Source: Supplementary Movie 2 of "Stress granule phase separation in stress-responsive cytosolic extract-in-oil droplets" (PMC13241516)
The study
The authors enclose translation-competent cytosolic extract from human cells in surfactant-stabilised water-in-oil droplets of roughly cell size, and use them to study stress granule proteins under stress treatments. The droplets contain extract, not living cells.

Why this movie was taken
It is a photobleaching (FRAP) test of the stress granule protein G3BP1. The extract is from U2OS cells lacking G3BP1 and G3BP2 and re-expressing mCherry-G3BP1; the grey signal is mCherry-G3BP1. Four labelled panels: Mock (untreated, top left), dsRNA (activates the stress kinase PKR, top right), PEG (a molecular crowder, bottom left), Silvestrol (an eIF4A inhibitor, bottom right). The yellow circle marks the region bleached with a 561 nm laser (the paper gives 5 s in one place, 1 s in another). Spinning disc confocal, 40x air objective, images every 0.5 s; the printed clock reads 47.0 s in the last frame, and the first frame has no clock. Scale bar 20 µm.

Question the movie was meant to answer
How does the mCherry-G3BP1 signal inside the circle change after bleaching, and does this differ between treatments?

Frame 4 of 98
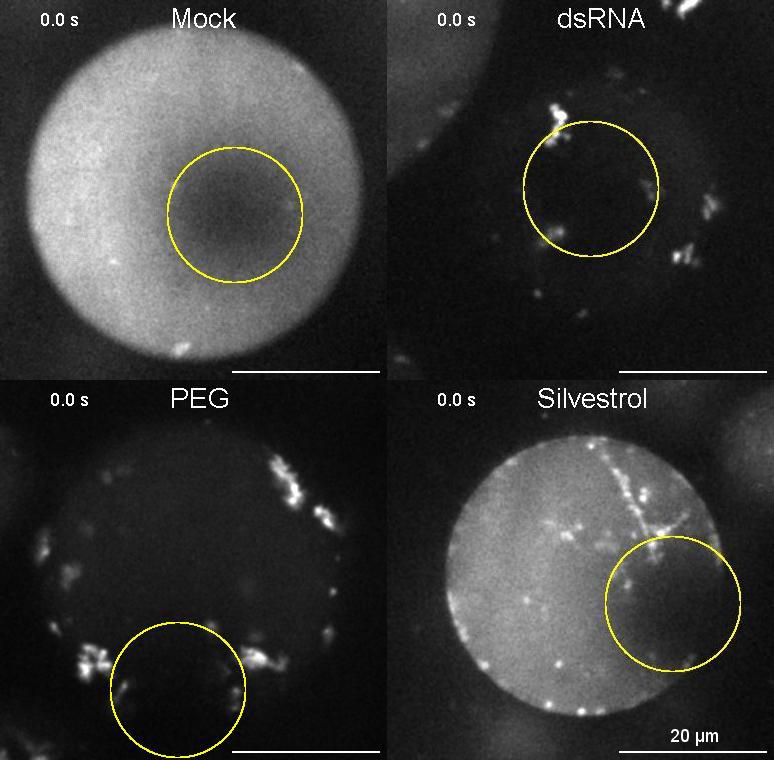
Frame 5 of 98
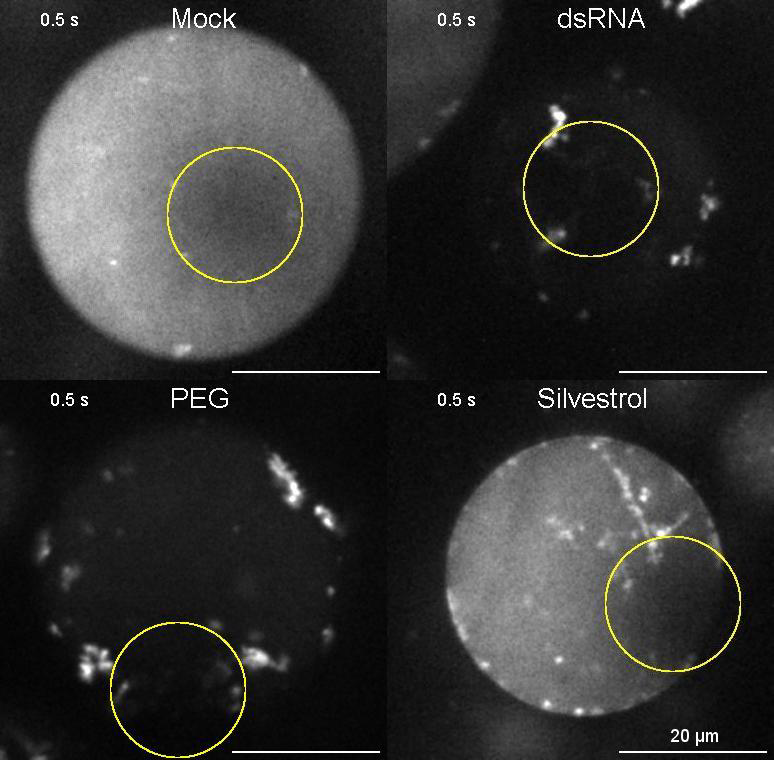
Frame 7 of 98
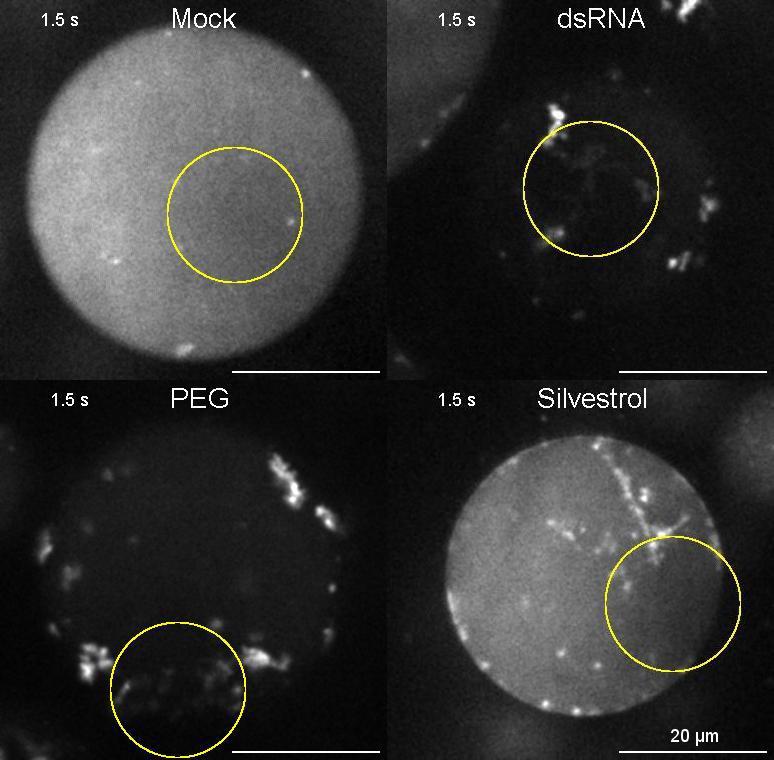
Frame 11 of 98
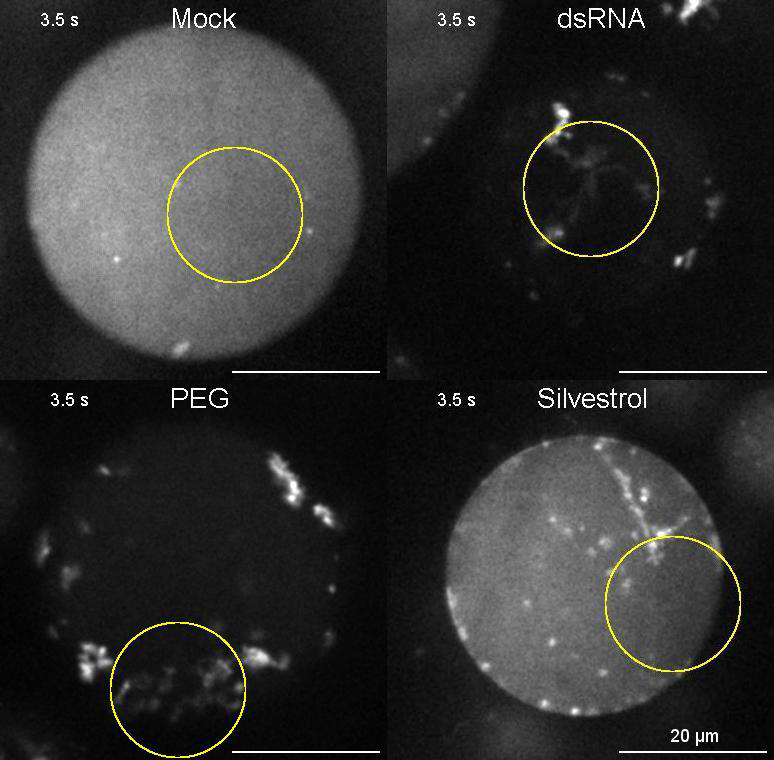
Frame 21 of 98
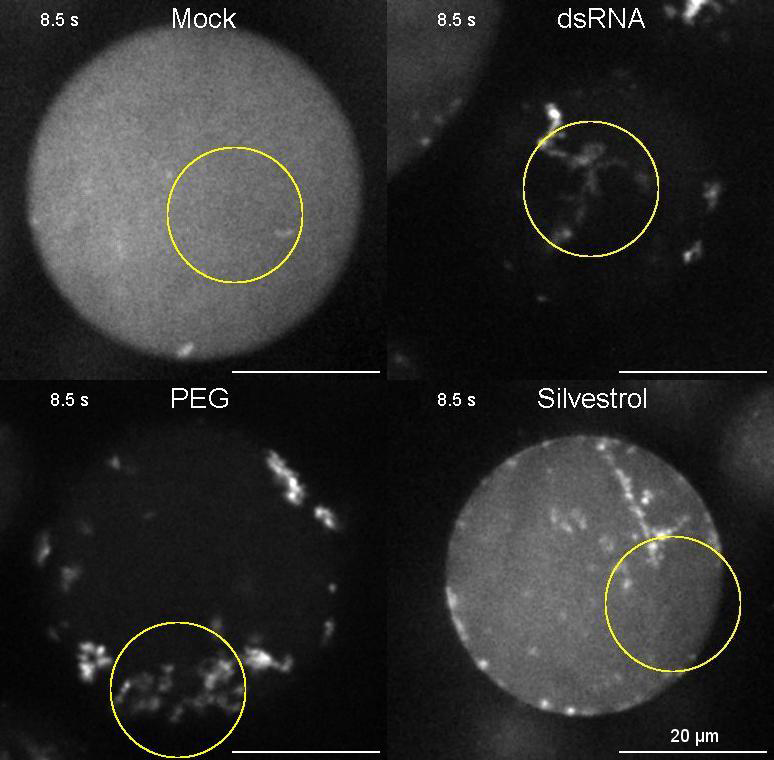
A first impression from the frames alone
Unbleached clusters do not show a clear matching loss while bleached branches recover. Seen: bleached dsRNA and PEG branches make most of their gain in about 10 to 15 s. The dsRNA rim cluster nevertheless stays very bright until roughly 25 s and then fades in bursts, and PEG neighbours still look brighter than the bleached chains at 47 s. Expected: if all clusters exchange through one soluble pool at the same rate, unbleached clusters should dim as bleached ones brighten, and all should converge relative to their G3BP1 content. Inference: unbleached clusters may exchange more slowly, may hold more sites, or may have a core shielded from exchange. Display saturation could hide the early loss. The circle's nearly restored share of in-focus signal points instead to near-complete mixing, so the two readings conflict.

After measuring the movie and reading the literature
Bleached and unbleached G3BP1 clumps stay unequal
In two extract droplets, bleached G3BP1 clumps refilled only part way, and 12 of 16 unbleached clumps were still relatively brighter 37-47 s later, but the movie cannot show whether unbleached clumps gave up protein, because they dim just as much in a slow-exchange control.

The decisive test failed, so it comes first. If unbleached clusters lose G3BP1 by exchange, they should dim more than clusters in silvestrol, where the bleached network does not refill. They do not: the median late/early signal is 0.55 for eight silvestrol clusters, 0.73 for ten PEG and 0.64 for five dsRNA. Imaging loss, motion and focus can produce dimming of this size. The movie therefore cannot say whether a matching loss is present or absent.

The most striking part of the finding, a dsRNA rim cluster that stays bright for 25 s and then fades in bursts, is best read as a display effect. Its core sits at the display ceiling until about 25 s; later drops come with a rebound, a shape change and an inward shift, and clusters in an untargeted neighbour swing as widely. Two dsRNA clusters with little or no clipping fall early, with time constants of 2 and 6 s, near the bleached hub's 4.9 s. This resembles exchange but, given the control, does not prove it.

What is seen is unequal endpoints. Bleached clusters refill in seconds in two of two droplets, to 0.225 and 0.40, and remain below a soluble pool that has itself fallen to 0.32 and 0.55. At 37-47 s, 12 of 16 unbleached clusters are above the bleached level; the rim cluster and three small ones are not. In seven large clusters most of the narrowing is over by 15-22 s, though two gaps still dip at the end. The pool is even by about 30 s, so slow spreading across the droplet is not the reason. The apparently restored share inside the dsRNA circle is mostly the outside signal falling.

I infer, at about even odds, a fast fraction that follows the depleted pool and a retained or slow fraction. Bleached clusters imply about 0.3, PEG unbleached ones about 0.6, so one value does not fit. Laser damage to bleached sites, a slow second phase and geometry remain open.

The paper reports the half-times and plots a plateau near 40%, without an unbleached or soluble curve; it normalises to a region of the same droplet. Supplementary Fig. 1i shows only unstressed extract. In cells G3BP1 had hardly any immobile fraction; partial recovery from mixed mobility is expected in theory.

The movie's PEG droplet appears as dsRNA in Fig. 8a, so I compare no treatments. Unclipped stacks with an unbleached droplet would decide.

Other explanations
1. Clipping plus motion or focus explains the rim plateau and bursts: about 85% for that part. It may also explain much of the unbleached dimming, given the silvestrol result. It does not explain why bleached clusters plateau below the pool.
2. Laser damage or lost binding sites in bleached clusters: about 20%. It predicts bleached below pool, as seen; not testable here.
3. Full exchange with a slow second phase unfinished at 47 s: about 15%. PEG T and dsRNA R2 gaps still fall at the end, but bleached plateaus are flat from about 20 s.
4. Geometry: bleach cone, depth, different thickness, or background error in the pool estimate: about 15% as the whole cause.
5. Reversible mCherry dark states: unlikely, since silvestrol clusters do not regain signal.
6. Unbleached clusters intrinsically slower, with more sites or a shielded core (the first reader's idea): under 10%; no measurement here separates it, and the fastest early falls (R1, R2) speak against it.

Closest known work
Nearest: PMC4344486 (opened), FRAP and photoconversion in U2OS cells: G3BP1 half-life about 2-3 s with an insignificant immobile fraction; IGF2BP1, YB1, HUR keep 60-70%. Same: fast G3BP1 exchange. Differs: cells, arsenate. Left as new: in two extract droplets bleached clusters stop below a measured, depleted soluble pool.
PMC9758202 (opened): half-FRAP reads bleached and unbleached halves together; within one body, not between clusters.
PMC13645380 (opened): theory of network-bound and mobile species giving fast partial recovery; fits in form only.
PMC4446327 (opened): FRAP normalisation errors, and the assumption that total bleach loss is small.
PMC13658236 (opened): lysate stress granules recover in seconds; passages read show no unbleached loss.
PMC5014549 (abstract only): stable core and less concentrated shell.

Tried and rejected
My first reading, that R1/R2 show an exchange-driven matching loss and that the silvestrol gap validates the measure, was withdrawn: it rested on one silvestrol branch, and eight silvestrol clusters dim as much as or more than the others. Box sums normalised to clipped values overstate the bleached plateau. Shape tracking loses the dark bleached network (match 0.6-0.7); kept as a lower estimate. The first rim ROI stopped at the circle; remeasured across it. Exponential fits to single unbleached PEG clusters were unstable. The dsRNA neighbour cluster changes about threefold across the bleach, so it serves only as motion noise. Automatically found mock regions were mostly the droplet body and are not used.

